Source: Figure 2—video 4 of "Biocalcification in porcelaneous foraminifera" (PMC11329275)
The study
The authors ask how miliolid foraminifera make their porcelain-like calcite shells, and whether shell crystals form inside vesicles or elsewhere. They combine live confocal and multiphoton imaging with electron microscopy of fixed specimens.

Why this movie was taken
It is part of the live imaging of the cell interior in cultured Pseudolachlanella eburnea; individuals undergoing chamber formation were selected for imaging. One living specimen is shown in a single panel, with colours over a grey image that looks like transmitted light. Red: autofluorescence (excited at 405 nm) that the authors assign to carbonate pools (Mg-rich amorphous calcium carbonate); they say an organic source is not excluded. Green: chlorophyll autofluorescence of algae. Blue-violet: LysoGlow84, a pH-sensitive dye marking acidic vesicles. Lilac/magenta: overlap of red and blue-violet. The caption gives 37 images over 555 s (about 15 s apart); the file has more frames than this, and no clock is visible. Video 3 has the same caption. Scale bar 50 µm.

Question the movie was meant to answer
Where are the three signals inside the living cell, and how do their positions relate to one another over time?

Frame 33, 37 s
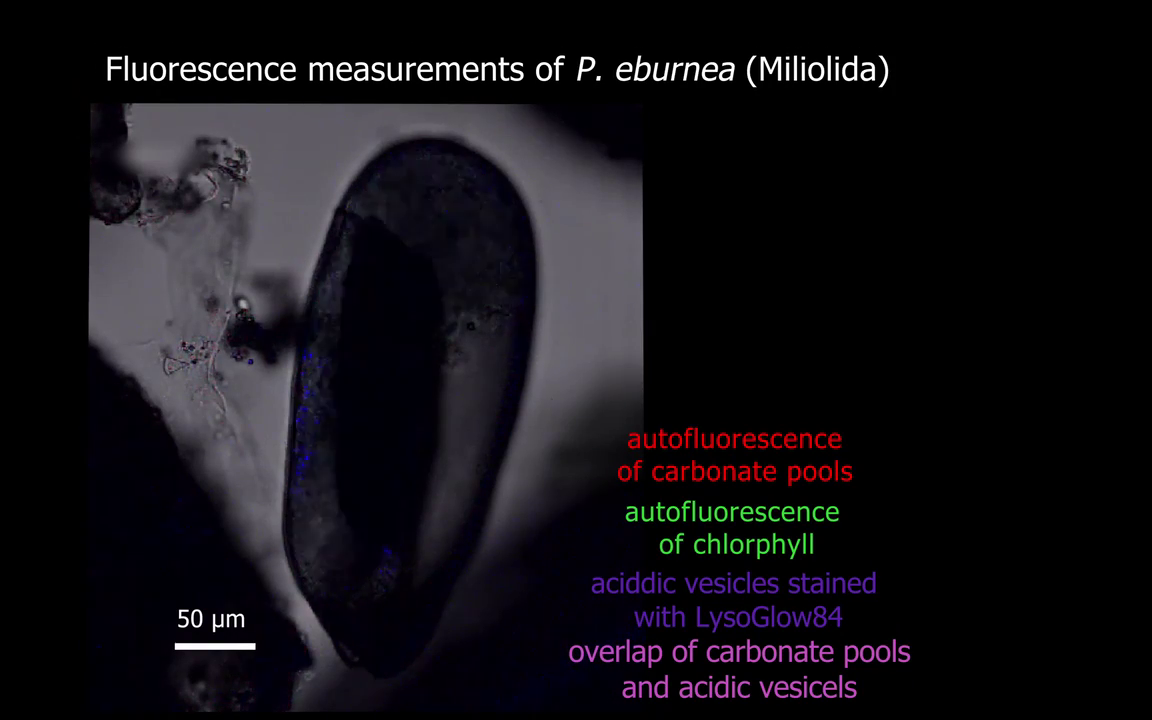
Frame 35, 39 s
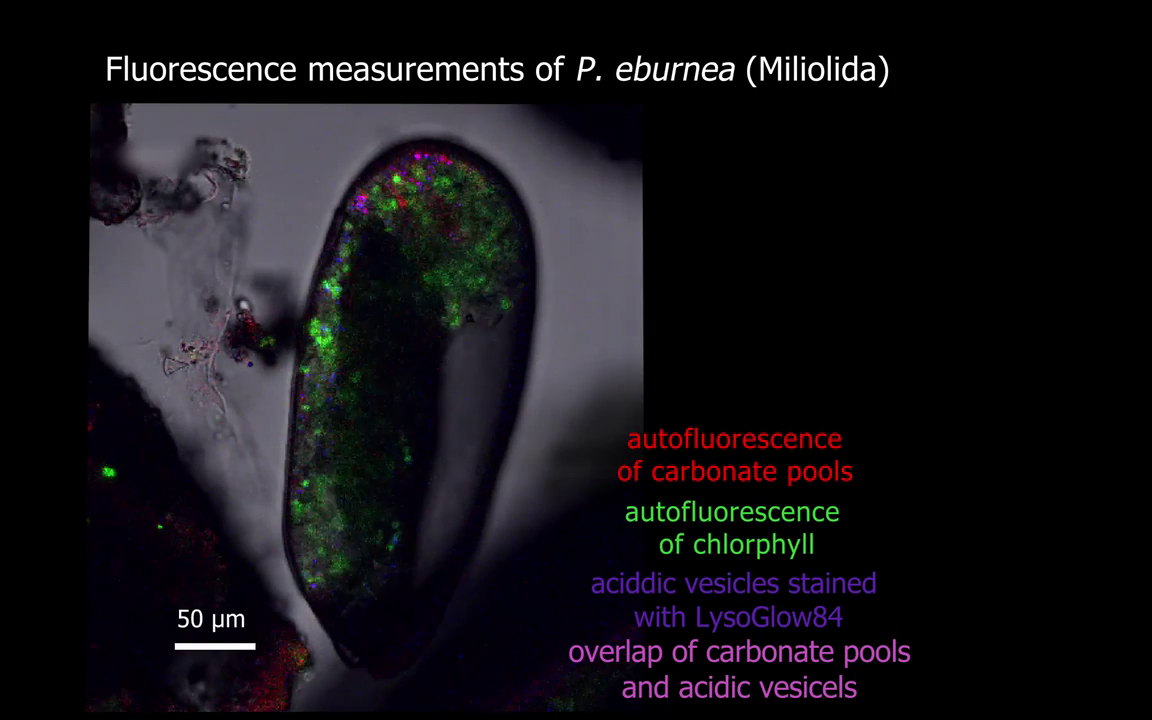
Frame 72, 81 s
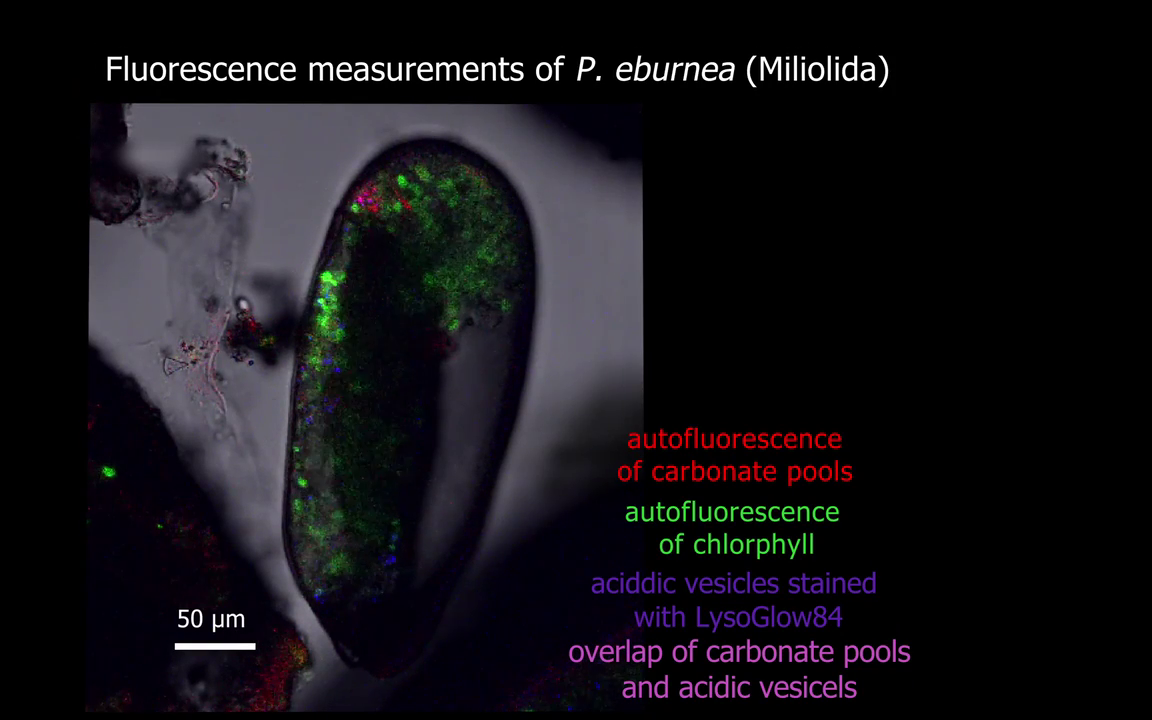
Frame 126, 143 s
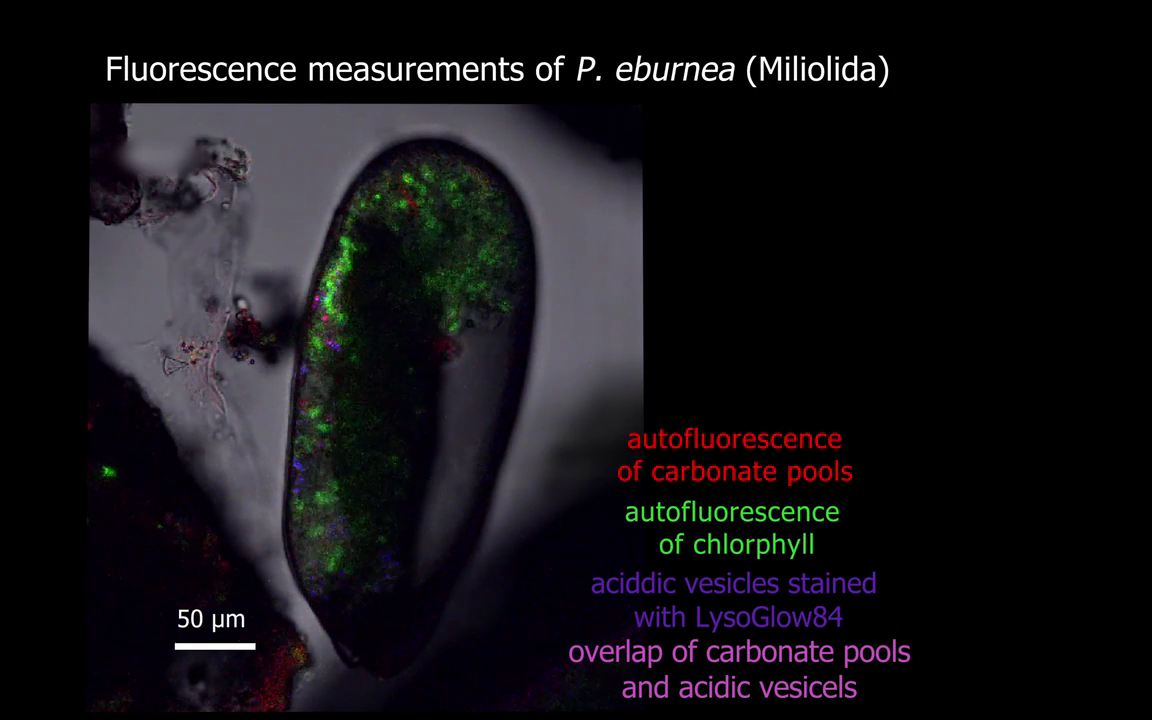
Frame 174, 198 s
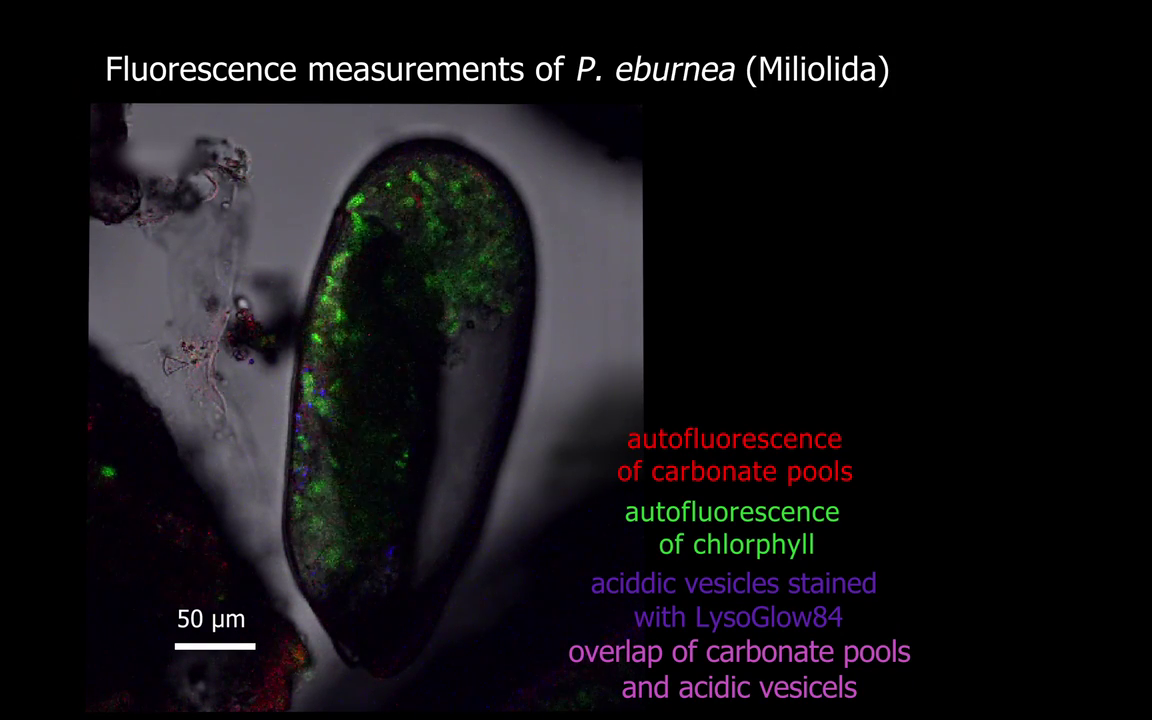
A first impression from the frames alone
A cytoplasmic lobe forms, gains carbonate-assigned signal without obvious acidity, then loses it within one image as it turns granular. Seen: no lobe at 39 s. A rounded body about 12 µm across, dark in transmitted light, is present by about 61 s. Its carbonate-assigned signal is strongest around 158-174 s with little LysoGlow84. Between 178 and 185 s the signal vanishes and the smooth body becomes loose granules reaching about 5 µm farther into the chamber. The neighbouring edge and the debris outside the shell stay sharp, so a focus change is a poor explanation. Inference: this could be packing and release of carbonate-rich material into the chamber lumen. It could also be waste expulsion, or a light- or stress-induced bleb that ruptures. The recording shows it once; later appearances are replays of the same images.

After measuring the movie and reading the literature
A glowing cell bulge swells, then breaks up
In one living shell-building foraminifer, a single bulge of cell material about 12 µm wide grew over about five minutes of laser imaging while brightening in the colour the authors assign to carbonate, then within one 15-second image lost that glow and became loose, non-glowing grains; why it did so is untested.

Cause and contents could not be tested: there is no dose series, unexposed control, viability or membrane dye, z-stack or chemistry. The claim is one event in one specimen, absent by eye from three other movies, of which only video 3 is a fair comparison.

The event is real. Beside the dark core, a rounded body swells into the clear chamber, reddens and breaks up. The file replays one acquisition every 212 frames, starting at frame 35, with about six file frames per image. At the caption's 15 s spacing the lobe appears by the second image, reaches 146 µm² by image 19 and lasts about five minutes, not two.

Between images 21 and 22 its red falls from 32.7 to 4.2, its dark area rises from 118 to 211 µm², and its edge moves 5.6 µm outward. A patch test along the lumen picks out this step and place from 34 steps. Debris, wall and outer scene neither shift nor blur. The remaining grains are not red.

Two details in the first report are too strong. Blue rises with red, though far less than in acidic spots, and Figure 2C, apparently this specimen at another time, shows a red-and-acidic cluster at this site. The lobe also becomes textured before it breaks up.

Sudden loss of red alone is not special. An apex cluster vanishes in one image without an outline change, and the left strip loses more red than the lobe at the same step and later regains it. Movement out of the plane explains those. The break-up of the outline is what sets the lobe apart.

A stress bleb that ruptures is my best guess, at about 45%. Algal motion in the left strip slows during the recording, and violet light can permeabilise and freeze cultured cells. Against this, the lobe begins before the slowing, apex motion is flat throughout, and video 3 under the same lasers shows no arrest.

Waste egestion and passage through the plane remain open. Release of carbonate is possible, since the authors propose exocytosis, but their model shows single vesicles at the wall, the residue is not red, and they leave an organic source open. Red and LysoGlow84 bands also overlap.

The nearest paper is the source itself, which displays a cluster but, in the passages read, not its growth or loss. My searches found no such event in foraminifera, in a limited collection.

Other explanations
1. Egestion of waste or digestive residue, about 20%. For: red plus some acid signal, a granular remnant that stays put, and Figure 2C's mixed red/acid puncta at apparently this site. Against: no food or waste marker; not seen elsewhere. Untested.
2. Vesicles and lobe moving through the optical plane, about 18%. For: red clusters elsewhere do vanish in one image without an outline change (apex) and return (left strip). Against: the lobe's own transmitted outline breaks up and spreads in the same interval while its neighbours stay registered and sharp. Loss of red alone could be this; the break-up is not. No z-stack.
3. Regulated release of carbonate-rich (Mg-ACC) vesicles into the lumen, about 10%. For: specimens were selected while forming chambers; the authors propose exocytosis of Mg-ACC. Against: grains left behind are not red; their model (Figure 5) releases single vesicles onto the growing wall, not a 12 µm packet into the lumen; red is not proven carbonate. Untested.
4. Splice, drift, focus jump or display artefact, under 3%: frame 162 is an ordinary image change (2.12) and surroundings do not shift.
Remainder: unlisted causes. Separate caveat: the red band (em. 420-490) overlaps LysoGlow84 (440-470), so dye may contribute to red (inference).

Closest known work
Nearest: PMC11329275 (source, opened): apparently the same specimen with a red/acid cluster at the site, and a proposed exocytosis of Mg-ACC vesicles; not the growth, break-up or loss of red. PMC4611486 (opened, passages only): 405 nm light permeabilises and 'freezes' cultured mammalian cells; differs in organism, dose and readout, no match for a bursting bleb in the passages returned. PMC5094710 (opened, passages only): porcelaneous foraminifer Amphisorus, streaming cytoplasm and contractile 10-50 µm vacuoles; no filling and break-up. Not opened, search results only: PMC5290161, PMC12047421, PMC12399780. Dubicka et al. 2023 on Amphistegina was searched for and not found. What is left as new: the time course of one lobe.

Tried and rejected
Drift or focus jump: rejected. Splice: frame 162 is ordinary; abnormal frames are 33-35, 245-247, 457-459. Replays as repeats: rejected, period 212 frames. Bleaching: rejected for the lobe, which brightens for 20 images. Sudden red loss as the distinctive feature: rejected, the largest patch drops elsewhere are greater (to -89, images 12-14 region) and the left strip loses more at the same step. Cell-wide lysis at the lobe step: rejected, the left strip regains signal. Arrest of motion as cause of the lobe: not supported, since the lobe begins before it and the apex measure is flat. Repeat in videos 1-3: none seen; automated test in video 3 uninformative.

